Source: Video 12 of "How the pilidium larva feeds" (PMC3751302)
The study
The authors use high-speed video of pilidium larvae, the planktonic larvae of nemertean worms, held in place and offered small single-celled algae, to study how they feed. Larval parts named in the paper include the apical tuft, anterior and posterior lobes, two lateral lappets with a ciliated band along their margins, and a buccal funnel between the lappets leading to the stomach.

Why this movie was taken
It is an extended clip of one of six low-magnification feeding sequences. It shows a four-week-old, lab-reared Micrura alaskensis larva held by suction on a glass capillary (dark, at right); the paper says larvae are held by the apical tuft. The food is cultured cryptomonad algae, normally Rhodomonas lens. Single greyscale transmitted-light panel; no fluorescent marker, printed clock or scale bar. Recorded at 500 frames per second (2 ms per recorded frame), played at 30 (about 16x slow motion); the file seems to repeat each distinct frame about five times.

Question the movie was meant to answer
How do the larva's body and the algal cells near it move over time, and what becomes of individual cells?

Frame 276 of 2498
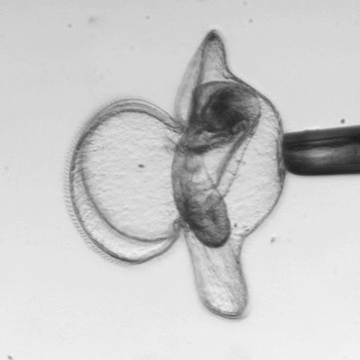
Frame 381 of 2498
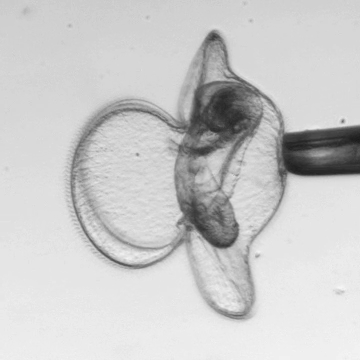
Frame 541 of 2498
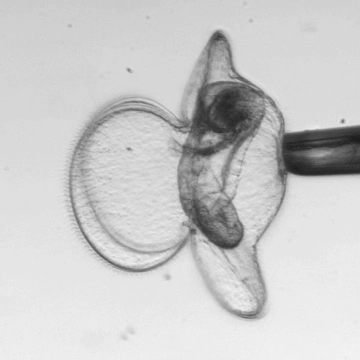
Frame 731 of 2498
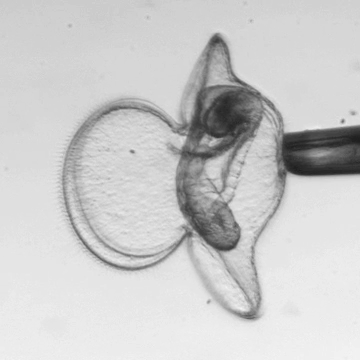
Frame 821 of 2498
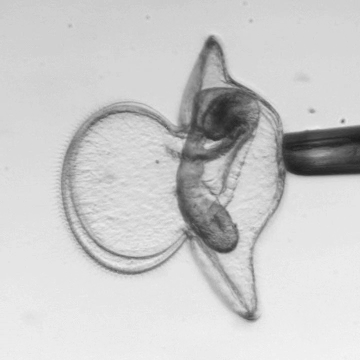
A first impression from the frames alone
The lappet-margin cilia pause and slow while the larva holds or takes in a cell. Seen: the travelling waves on the oral lappet fringe nearly stop twice, about 10 ms each, while the first alga slows between the lappets (about frames 276-381). They then run slowly while it lingers and quicken as it turns inward. After the second response the fringe stands out as a sharp, almost still comb (frames 1466-1498) as that alga enters the funnel. Inference: the larva may switch off the outer band to reduce outflow at the rim while prey is inside, and the arrest may share a trigger with the muscle response. The first two pauses come without any new body movement, so arrest may be controlled separately from muscle.

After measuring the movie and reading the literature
Apparent cilia pauses mostly reflect flap sliding
In one worm larva the wave of beating cilia along a flap seems to stop while it handles prey, but the flap is sliding the other way at those moments, and allowing for that removes most or all of each pause.

First, the limits: this is one rim of one larva, tissue motion was tracked in the same fitted rim coordinate as the cilia, and the answer depends partly on how close to the rim tissue is measured. A coordinate-free tissue track, the second lappet and beat amplitude were not tested.

A pilidium drives water past its two flaps (lappets) with a band of cilia whose beats form a travelling wave. The first reader saw this wave nearly stop twice after a gulp, run slowly while the cell lingered, and later stand as a still comb, and suggested the larva switches the band off, separately from its muscles.

The stalls are in the pixels: 5 of 5 windows examined slow or stop in camera view, at 222-240, 277-303, 353-375, 1466-1500 and 1905-1940. Repeated frames and aliasing are excluded.

But the tissue moves too. Marks 2-8 px inside the rim slide against the wave in 5 of 5 windows, and subtracting that leaves 0.34-0.42 px per frame, close to most other epochs (0.33-0.49). The slow run at 501-700 and quickening at 701-870 also go. With deeper strips the correction is complete in 2 of 5 windows, including the comb; dips remain in the other three, including both reported pauses. A patch deeper still suggested full arrest. The nearest strip may also pick up some of the wave, which inflates its correlation (r 0.95-0.98), though a stalled wave cannot by itself make tissue appear to run backwards. So complete arrest is unlikely, partial slowing at the two pauses is not excluded, and the still comb is the most securely explained. An imposed 12 ms freeze was detected in the camera-frame measure.

Elsewhere, 1 of 3 other side-view sequences in Video 4 (E) shows the same cancellation; A is unreliable and reads against it, and B could not be measured.

The claim that the pauses come without body movement is wrong: rim tissue slides in each. Muscle recoil as the cause is inference.

The paper already reports and plots real outer-band arrest at capture (Figure 5C), interpreted as holding prey. Figure 2F shows this recording's first capture. The caption says the cell escaped and was recaptured, so the 'second alga' is by that account the first, and only frames 1 to about 150 are prey-free. That leaves no adequate control for a prey-linked pause in this movie. The result is mainly an artefact of a moving reference frame, and of low interest.

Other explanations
1. Complete brief nervous arrest at the two pauses. For: real arrest is published (Fig 5C); the deep patch gave near-zero relative speed. Against: all three nearer strips leave forward motion. About 0.1. 2. Partial slowing plus tissue motion. For: residual dips in deeper strips at 3 of 5 windows; segment F 0.31 against 0.43. Against: nearest strip shows none. About 0.35; overlaps the best explanation. 3. Jitter of the shared rim coordinate. For: fringe and marks are sampled in it. Against: rim x drifts only about 0.2 px at 351-376 and strips differ in speed. It would also be an artefact. About 0.1. 4. Aliasing or repeated frames: excluded. 5. A row of non-beating cilia forming the comb: its traces advance relative to tissue at 0.40-0.60. About 0.03.

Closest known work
PMC3751302 (opened): reports and plots primary-band arrest with inner-band activation at capture (Fig 5C). Same: outer-band arrest tied to prey retention. Different: sustained arrest in frontal view; here brief rim stalls in side view that are mostly tissue motion. PMC7017327 (opened, passages): review of neural control of larval cilia, with coordinated closures in annelids, molluscs and echinoderms and pilidium band innervation; plausibility only. PMC13245902 (abstract listing only, not opened): coral larvae contract and arrest cilia together. Left as new: only a caution that rim waves must be read relative to moving tissue.

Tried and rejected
Unconstrained cross-correlation of the fringe slipped by a wavelength; replaced by Gabor phase velocity. A tissue patch more than 22 px inside suggested true arrest; set aside because marks nearer the rim move differently, though this choice of strip matters to the result. Automatic alga tracking latched onto lappet edges; frames viewed instead. The 900-1430 prey-free comparison was dropped after the caption. Sequences A and B of Video 4 were too poor.

